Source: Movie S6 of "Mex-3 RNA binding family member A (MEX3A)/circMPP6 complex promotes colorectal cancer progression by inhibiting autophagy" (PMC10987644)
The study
The authors ask what MEX3A does in human colorectal cancer cells, including whether it undergoes liquid-liquid phase separation and whether its intrinsically disordered regions (IDRs) matter for this. They compare EGFP-tagged full-length MEX3A, a construct called IDRs, and one with the IDRs deleted (IDRs△).

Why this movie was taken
It is one of six fluorescence recovery after photobleaching (FRAP) recordings, three constructs in two cell lines. This one shows EGFP-MEX3A-IDRs△ in an SW480 cell. Green is EGFP, so it reports the tagged protein; the caption calls the bleached target a punctum. It is a single-panel close-up from a Zeiss LSM880 confocal with fast Airyscan. According to the methods, bleaching used a 488 nm laser at 90% power for 30 s, then fluorescence was tracked for 6 min at 0.5 s intervals. No clock or scale bar is visible in the frames supplied, and the file's playback rate relative to real time is not stated.

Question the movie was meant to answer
How does the EGFP signal at the bleached punctum behave over time after photobleaching?

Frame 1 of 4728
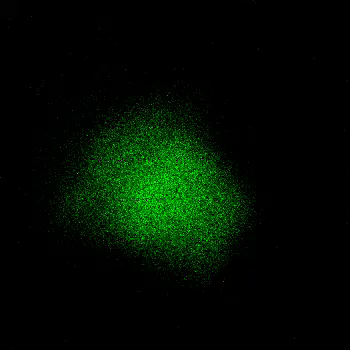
The EGFP-tagged MEX3A lacking its IDRs fills one compact, structureless body with almost nothing around it, and this is probably the punctum itself at high zoom rather than the whole SW480 cell. No nucleus, organelle shadow or cell border interrupts it, its edge fades over nearly half its width as expected for something small near the optical limit, and the caption names a punctum as the target. From other work, MEX3A carries two RNA-binding KH domains and a C-terminal RING ligase domain, and can join P-bodies, presumably through RNA (PMC8151450). Those contacts might let it cluster even without its IDRs, although the image does not test this.

The punctum is slightly lopsided rather than round, and its bell-shaped brightness probably reflects thickness and optical blur. The graininess is mostly photon noise. The surrounding cytoplasm may still hold dilute protein too faint to display.

FRAP tests exchange: the laser destroys EGFP fluorescence, so any return should mostly require unbleached protein to move in. If the whole punctum is bleached, that supply must come from the surrounding pool. No bleached gap is evident, so this is probably the prebleach state.

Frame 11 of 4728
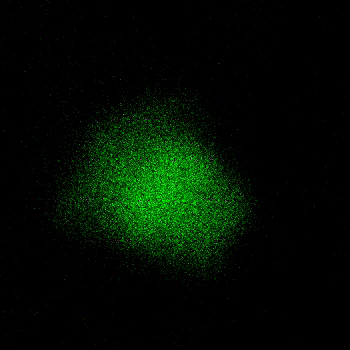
The punctum of IDR-deleted MEX3A holds steady over this short interval, with no visible bleaching or recovery. It keeps the same slightly lopsided outline and bright centre, and its total EGFP changes by only a percent or two, no larger than scan-to-scan flicker.

The fine grain is rearranged between scans while the smooth body persists. This supports reading the grain as photon noise rather than as smaller assemblies inside the punctum, although faint or short-lived structure could still be hidden.

A steady punctum does not mean that its molecules are still: proteins can enter and leave at equal rates while the total stays constant. Only bleaching would reveal that exchange, and none is evident yet. If the file spans the whole recording evenly, these ten frames probably cover only a second or so, too little to judge slower behaviour.

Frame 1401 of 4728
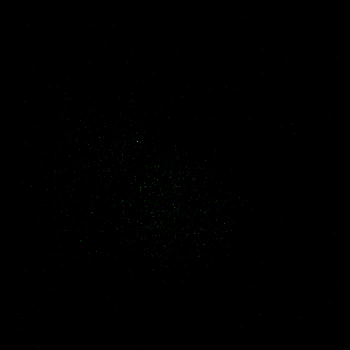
The laser has abolished almost all EGFP fluorescence from the IDR-deleted MEX3A punctum, and a small fraction is now slowly returning. The signal falls to the detection floor within a few frames of the bright state, so the 30 s bleach itself is probably not in the file. Sparse photons then gather over the old punctum and increase steadily, reaching roughly 1.5% of the prebleach brightness by the end of this interval. The area around it does not brighten comparably, so this is not a general rise in background. The one brighter speck is about the size of a noise grain.

Because the whole punctum was bleached, the return most likely reflects fluorescent protein arriving from the surrounding cell. EGFP can also recover from reversible dark states, but where measured in cells this took seconds (PMC4169462), which fits poorly with a rise lasting more than a minute.

In the paper's companion recordings, bleached full-length MEX3A droplets regain much more over the same span, roughly a third of their signal. The long bleach therefore need not empty a cell, though it could have depleted this one.

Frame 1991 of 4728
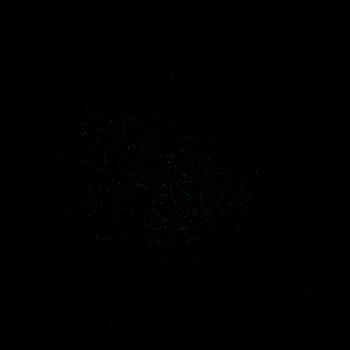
The punctum of IDR-deleted MEX3A continues to recover, but very slowly. The photons gathered over it become about a third more abundant, lifting the signal from roughly 1.5% to 2% of its prebleach brightness. They remain sparse enough that neighbouring scans look alike, and the gain shows only when the punctum is followed over the whole interval. No advancing front crosses it, and no speck persists.

If the file spans the recording evenly, this interval is about 45 s. Freely diffusing protein would cross a small punctum far faster, so free diffusion into an open space is not what limits the return. Tight binding inside the punctum, slow passage across its boundary, or a scarce fluorescent supply outside could each hold it back. From theory, supply, internal mixing and the interface can all limit exchange when a whole droplet is bleached (PMC11424094).

The rise also means that any bleaching by ongoing imaging is smaller than the gain. Some of the faint signal could be autofluorescence, but that alone would not explain a steady increase.

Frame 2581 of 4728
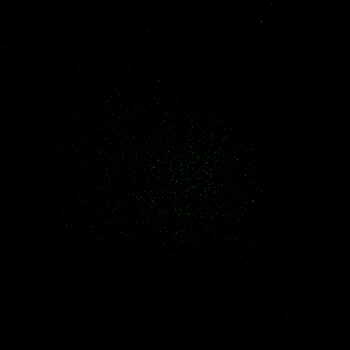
The punctum of IDR-deleted MEX3A keeps regaining EGFP at about the same slow pace, rising from roughly 2% to 2.5% of its prebleach brightness. The gain is strongest in its denser part, which stands out more clearly than before, but it builds gradually and exceeds scan-to-scan variation only across the interval. No advancing edge or new compact assembly appears.

If the file spans the recording evenly, recovery has now run for a little over three minutes without levelling off. A slow, nearly steady return fits molecules that exchange rarely with the surroundings, or a surrounding pool that is thin or was itself largely bleached. These remain hard to separate, because no fluorescent cytoplasm is visible as a reference.

The small return cannot by itself show that the punctum is solid. In benchmark systems, recovery of a fully bleached structure does not reliably distinguish a phase-separated condensate from protein held at clustered binding sites (PMC9758202).

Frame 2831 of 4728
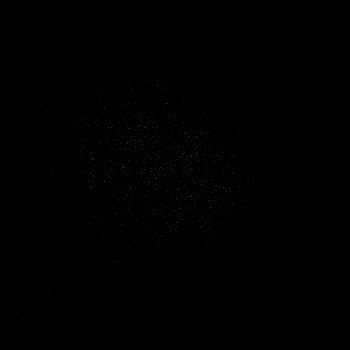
The punctum of IDR-deleted MEX3A gains a little more EGFP, rising from roughly 2.4% to 2.6–2.7% of its prebleach brightness, while occasional brighter specks fail to persist in one place.

The returned signal is spread somewhat more evenly through the punctum than before, and its centre shifts only slightly. A more even spread could mean that newly arrived molecules are mixing inside the punctum, but a small change in focus or tilt would look the same with so few photons.

The signal stays much denser over the punctum than around it, so it is not detector noise alone. If the file spans the recording evenly, this adds only about 20 s. The slow rise still favours a weak exchange with the surroundings, without showing whether tight retention inside or a scarce fluorescent supply outside sets the pace.

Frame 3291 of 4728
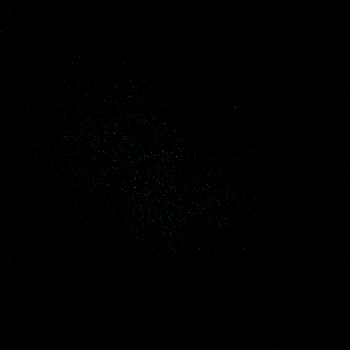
The punctum of IDR-deleted MEX3A stretches into a longer, slanting body while its recovery nearly pauses. Its length grows from about 1.4 to 1.7–1.8 times its width, because one flank draws in and the ends reach farther apart. The change builds gradually and persists, so it exceeds photon noise. Total EGFP rises little over the interval, staying near 2.7–2.8% of prebleach.

Drift alone would move the punctum without reshaping it. Real deformation, rotation of an already lopsided assembly, or two neighbouring assemblies coming into the same optical slice could all produce the longer outline, and a focus change could contribute. A fluid droplet governed by surface tension tends to round up, so a lasting elongation would fit a stiffer or compound assembly. The companion full-length droplets also become irregular at times, however, so shape alone does not settle this.

Because the signal is redistributed with little net gain, the new outline is not simply fresh protein filling one end. No smaller speck persists within it.

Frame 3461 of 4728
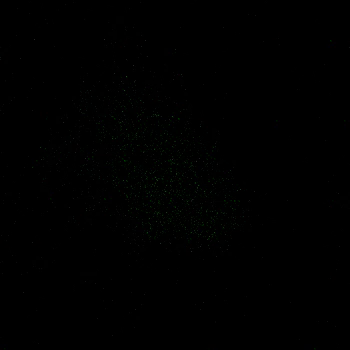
The elongated punctum of IDR-deleted MEX3A holds its shape while its EGFP creeps up again, to about 3% of the prebleach brightness. It keeps the same slanting outline, still about 1.7 times as long as wide, with one fairly distinct flank. Brighter specks appear in new places each time, so no separate assembly forms inside it.

The persistence argues against a brief focus flicker and fits an assembly that does not quickly round up, although a lasting focus offset or a rotated view would look the same. If the file spans the recording evenly, only about 13 s have passed, short for a viscous body to relax.

It is also short for newly made EGFP to mature and contribute much. The small gain therefore more likely reflects surviving fluorescent protein exchanging in from the surroundings, though a slight focus improvement could add to it.

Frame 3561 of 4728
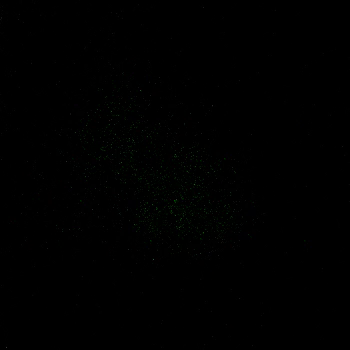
The punctum of IDR-deleted MEX3A now resolves into two lobes, a denser one at one end of the slanting body and a thinner one at the other, with one flank drawn in between them. This separation recurs over several scans, although its sharpness varies, so my earlier reading that the shape was holding was premature. Overall EGFP stays near 3% of prebleach, and no speck persists.

Two lobes could be two adjoining assemblies that were blurred together before, or one assembly pinching in the middle. The punctum was already lopsided before bleaching, which suits two unequal parts, but a turn or focus shift that separates them in the optical slice would look the same.

The denser lobe gains its share mainly as the thinner one loses some, so this is not clear inflow into one lobe. If the file spans the recording evenly, only about 8 s have passed. That makes a focus or orientation change a serious alternative to true remodelling, and none of these reveals how mobile the bleached protein is.

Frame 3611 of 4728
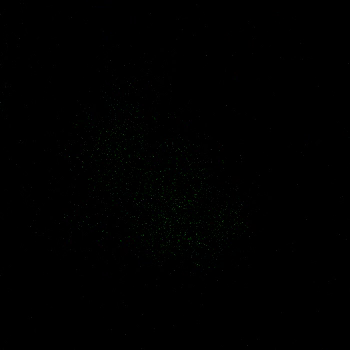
The two-lobed punctum of IDR-deleted MEX3A persists without clear further change, and its recovered EGFP stays near 3% of prebleach. The denser lobe remains at the same end, and the gap between them sharpens and blurs from scan to scan. The whole body shifts by about a tenth of the punctum's original width toward the denser end. Individual specks appear in new places, so no separate assembly forms.

If the file spans the recording evenly, only about 4 s have passed, too short to expect measurable gain at the slow pace seen so far. Freely mixing protein could largely even out a concentration difference across such a small body in that time. A lasting imbalance therefore suggests lobes of different thickness, or protein that does not mix freely between them; the data cannot choose.

The joint shift fits the punctum being carried within the cell, or sample drift, better than one lobe growing.

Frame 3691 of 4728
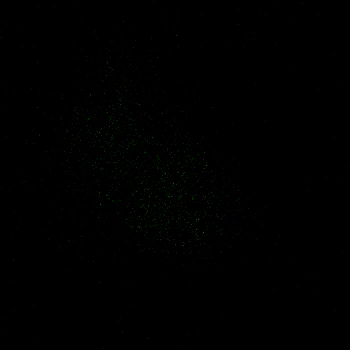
The punctum of IDR-deleted MEX3A moves as a unit while its recovered EGFP stays level near 3% of prebleach. Both lobes shift the same way, toward the thinner end, by roughly a tenth of the punctum's original width, reversing the previous small move, and the gap between them partly fills in. The total does not clearly rise and specks keep changing place, so neither a burst of incoming protein nor a new assembly explains the move.

Because the lobes move together and then reverse, transport or jostling of the punctum in the cytoplasm, or drift of the sample or stage, fits better than contraction of one side. Some focus change may blur the gap. Similar wandering occurs in the companion droplet recordings, so it is not peculiar to this construct.

For FRAP, such movement means that a fixed measuring region could gain or lose signal without molecular exchange. The earlier slow gain survives when the whole area around the punctum is counted, so it is not explained by sideways movement.

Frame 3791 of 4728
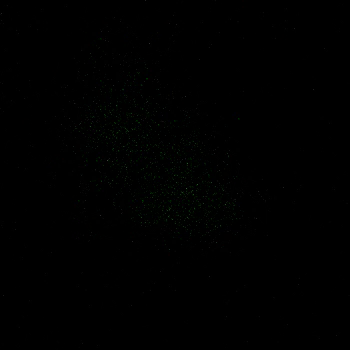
The thinner lobe of the IDR-deleted MEX3A punctum becomes gradually closer in density to the denser one, while total EGFP stays near 3% of prebleach. The evening-out is modest but builds over several scans rather than appearing only at the end. The sum changes too little to identify fresh protein arriving, and no front of signal crosses the punctum.

Exchange between the lobes could level them, which would make them connected parts of one assembly. A slow tilt or focus change that brings more of the thinner lobe into the optical slice would do the same, and the punctum also wavers sideways in this interval, so the optical explanation is at least as likely.

That weakens my earlier point about a lasting imbalance: the two lobes recur, but their relative strength does not hold. No speck persists as a separate assembly. If the file spans the recording evenly, this adds about 8 s, too little for the slow recovery to advance measurably.

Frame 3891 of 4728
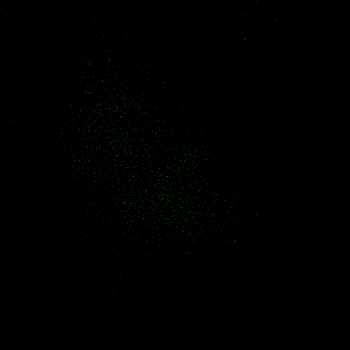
The punctum of IDR-deleted MEX3A shows a brief brightening midway through the interval, by roughly a tenth, that fades again within a few scans, leaving its recovered EGFP a little above 3% of prebleach. No compact core forms, so chance photon clustering or a momentary focus change explains it better than a pulse of protein arriving and leaving.

Both lobes shift together to the same side by about a tenth of the punctum's original width, and by the end they are closer to equal in density. This fits the whole assembly being displaced or tilting better than one lobe growing, although some mixing between lobes remains possible.

If the file spans the recording evenly, nearly five minutes have passed since the bleach. Protein that repeatedly and quickly binds and releases RNA would be expected to exchange more fully over that time, given a fluorescent pool. The small return therefore suggests long retention inside the punctum, slow entry, or a scarce fluorescent pool outside; it does not tell which.

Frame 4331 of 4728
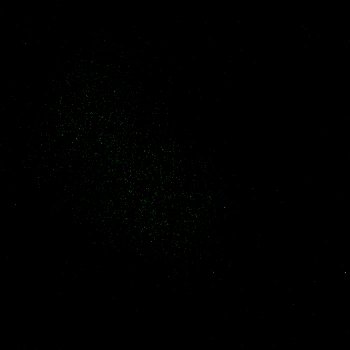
The two-lobed punctum of IDR-deleted MEX3A keeps its small recovered signal, a little above 3% of prebleach, with almost no further gain. One brighter speck midway through the interval does not last. Both lobes wander together, go partway back, and end displaced to one side by roughly a sixth to a fifth of the punctum's original width, with the gap between them less distinct. Displacement of the whole assembly within the cell, or sample drift, fits this shared motion.

If the file spans the recording evenly, this interval is about 33 s and about five and a half minutes have passed since the bleach. The rise has flattened compared with the first three minutes. One reading is that the small exchangeable fraction has mostly turned over and the rest stays put; another is that the fluorescent pool outside is nearly spent. A focus change could also mask a small gain.

The punctum still lacks an unbleached reference in view. The movie alone therefore cannot say how much of this limited return is due to removing the IDRs.

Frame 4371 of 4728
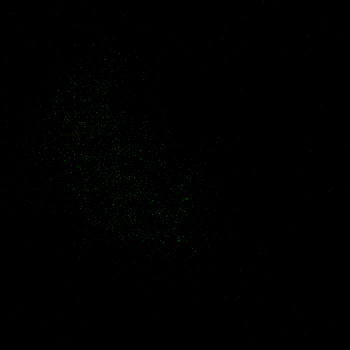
The punctum of IDR-deleted MEX3A stays at a little above 3% of its prebleach EGFP, with no clear gain or loss. The few brighter specks near one end in the last scan were not there in the scans before, so they look like chance photon clusters rather than protein assembling. The two lobes are nearly matched in density and the gap between them is shallow.

The whole punctum drifts slightly to the same side as before, mostly in one direction and with no clear change of outline. If the file spans the recording evenly, the interval is only about 3 s, so a shift this small could be the assembly moving in the cytoplasm or the sample drifting.

The interval is too short for the slow recovery to show, and nothing here tells whether tight retention or a scarce fluorescent supply limits it.

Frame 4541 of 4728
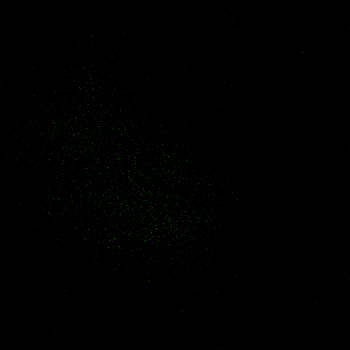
The recovered EGFP in the IDR-deleted MEX3A punctum becomes weighted toward one lobe. The lobe at that end grows broader and denser while the opposite lobe thins, and the imbalance lasts through the later part of the interval, so it is more than scan-to-scan flicker. The total, about 3.5% of prebleach, hardly changes within the interval, and the denser lobe has no compact core, so this looks like redistribution rather than new protein entering.

Mixing of mobile molecules between the lobes would tend to even out such a difference, not build it. A slow tilt or focus change, bringing more of one lobe into the optical slice, is likelier, and the punctum moves partway back from its earlier drift at the same time. A real flow of material from one lobe to the other is possible but untested. If the file spans the recording evenly, this took about 13 s. A FRAP region placed over that lobe could therefore rise without any exchange with the surroundings.

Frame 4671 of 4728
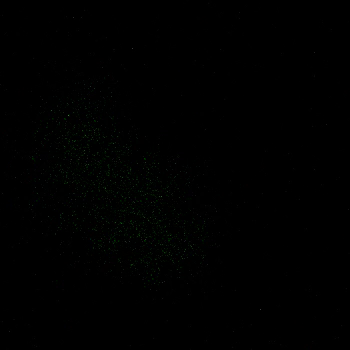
The punctum of IDR-deleted MEX3A brightens again by about a tenth, to nearly 4% of its prebleach EGFP, and its lobes even out. The thinner lobe regains density unevenly from scan to scan, and by the end both lobes form one slanting band, shifted together to one side.

The gain lasts through the interval's later scans, so it is not one noisy scan. It could be continued slow entry of unbleached protein, but it is faster than the preceding minutes and comes with movement, so the punctum coming into better focus probably contributes. The imbalance I described last time was temporary, which fits tilt or focus better than protein lodged in one lobe, although mixing between lobes could also level them.

If the file spans the recording evenly, this took about 10 s and almost six minutes have passed since the bleach. The return remains very small, so most of the bleached protein has probably not been replaced by fluorescent protein.

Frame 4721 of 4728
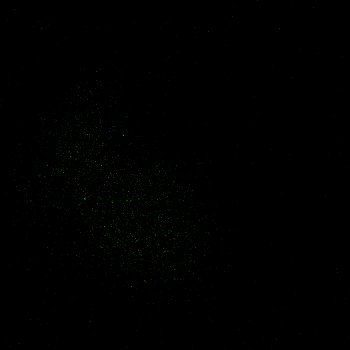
The punctum of IDR-deleted MEX3A ends the recording with only about 4% of its prebleach EGFP restored, far above the floor just after the bleach but still very dim. One brighter speck in the last scan is no larger than a noise grain and is probably a chance photon cluster. The punctum shifts a little further as a unit, its two lobes persist, and the total wavers without further gain, again fitting movement or focus.

If the file spans the recording evenly, this adds about 4 s to nearly six minutes of recovery. The whole punctum was bleached and the return was slow and slight, so its protein exchanges little with a fluorescent supply, whether because it is held tightly, enters slowly, or finds few unbleached molecules nearby.

In the companion recordings, full-length MEX3A droplets regain a little over half of their signal, and the IDRs construct in SW480 about 85%. That contrast supports the IDRs promoting exchange. A half-bleached punctum and a record of the surrounding pool would show whether movement inside or supply from outside is limiting.

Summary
MEX3A is an RNA-binding protein, and its disordered regions could supply the weak contacts that keep condensates fluid. The EGFP-tagged protein lacking those regions begins as one compact, slightly lopsided body, probably the punctum itself at high zoom rather than the whole SW480 cell (frames 1–11). Its fluorescence drops to the detection floor by about frame 17, so the 30 s bleach is probably not in the file. EGFP then returns very slowly over the whole punctum: roughly 1.5% of the prebleach brightness by frame 1401, 2.5% by frame 2581, 3% by frame 3461 and 4% by frame 4721, about six minutes after the bleach if the file spans the recording evenly. From about frame 3291 (4 min 10 s) the punctum is clearly elongated, by frame 3561 it shows two lobes, and it later drifts sideways as a unit, through movement in the cell, tilt, focus or sample drift. The slow, slight return suggests that the protein exchanges little with its surroundings, although a scarce unbleached supply could have the same effect.

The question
EGFP at the bleached punctum recovers only slightly and slowly. The bright punctum of frame 1 is abolished by about frame 17; a faint signal builds steadily through frames 1401, 1991 and 2581, rises more slowly and unevenly through frames 3291–4331, and ends near 4% of prebleach at frame 4721. These figures are display brightness, so the faintest early values are approximate, and focus probably contributes to the late gain. Brightening is not matched in the surrounding area. In the companion recordings, full-length droplets regain about 54% (DLD-1) and 59% (SW480), the IDRs construct about 85% (SW480), and the IDR-deleted punctum in DLD-1 about 12%. This supports slower exchange without the IDRs, but from single examples. A fully bleached structure cannot by itself distinguish a solid-like condensate from protein held at clustered binding sites (PMC9758202), or tight retention from a depleted pool.

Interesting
First, the return is small and gradual rather than absent. Supply from outside, passage across the boundary or mixing inside can each limit exchange of a fully bleached droplet (PMC11424094). I am moderately confident that tight retention contributes. Bleaching half the punctum, a shorter bleach and a record of the surrounding cytoplasm would separate these.

Second, the IDR-deleted protein still forms a compact body. Its KH domains binding RNA in an existing granule, such as a P-body, could recruit it without IDR-driven condensation. Confidence is low. A P-body marker, RNA-binding mutants and RNase treatment would test it.

Third, the punctum becomes two-lobed and does not round up by the end of the recording. It may be two adjoining assemblies or one stiff, irregular one, but rotation and focus could produce the same view, and full-length droplets also change shape. Confidence is low. Three-dimensional imaging, fixed fiducial beads and watching contacts between puncta for fusion would help.

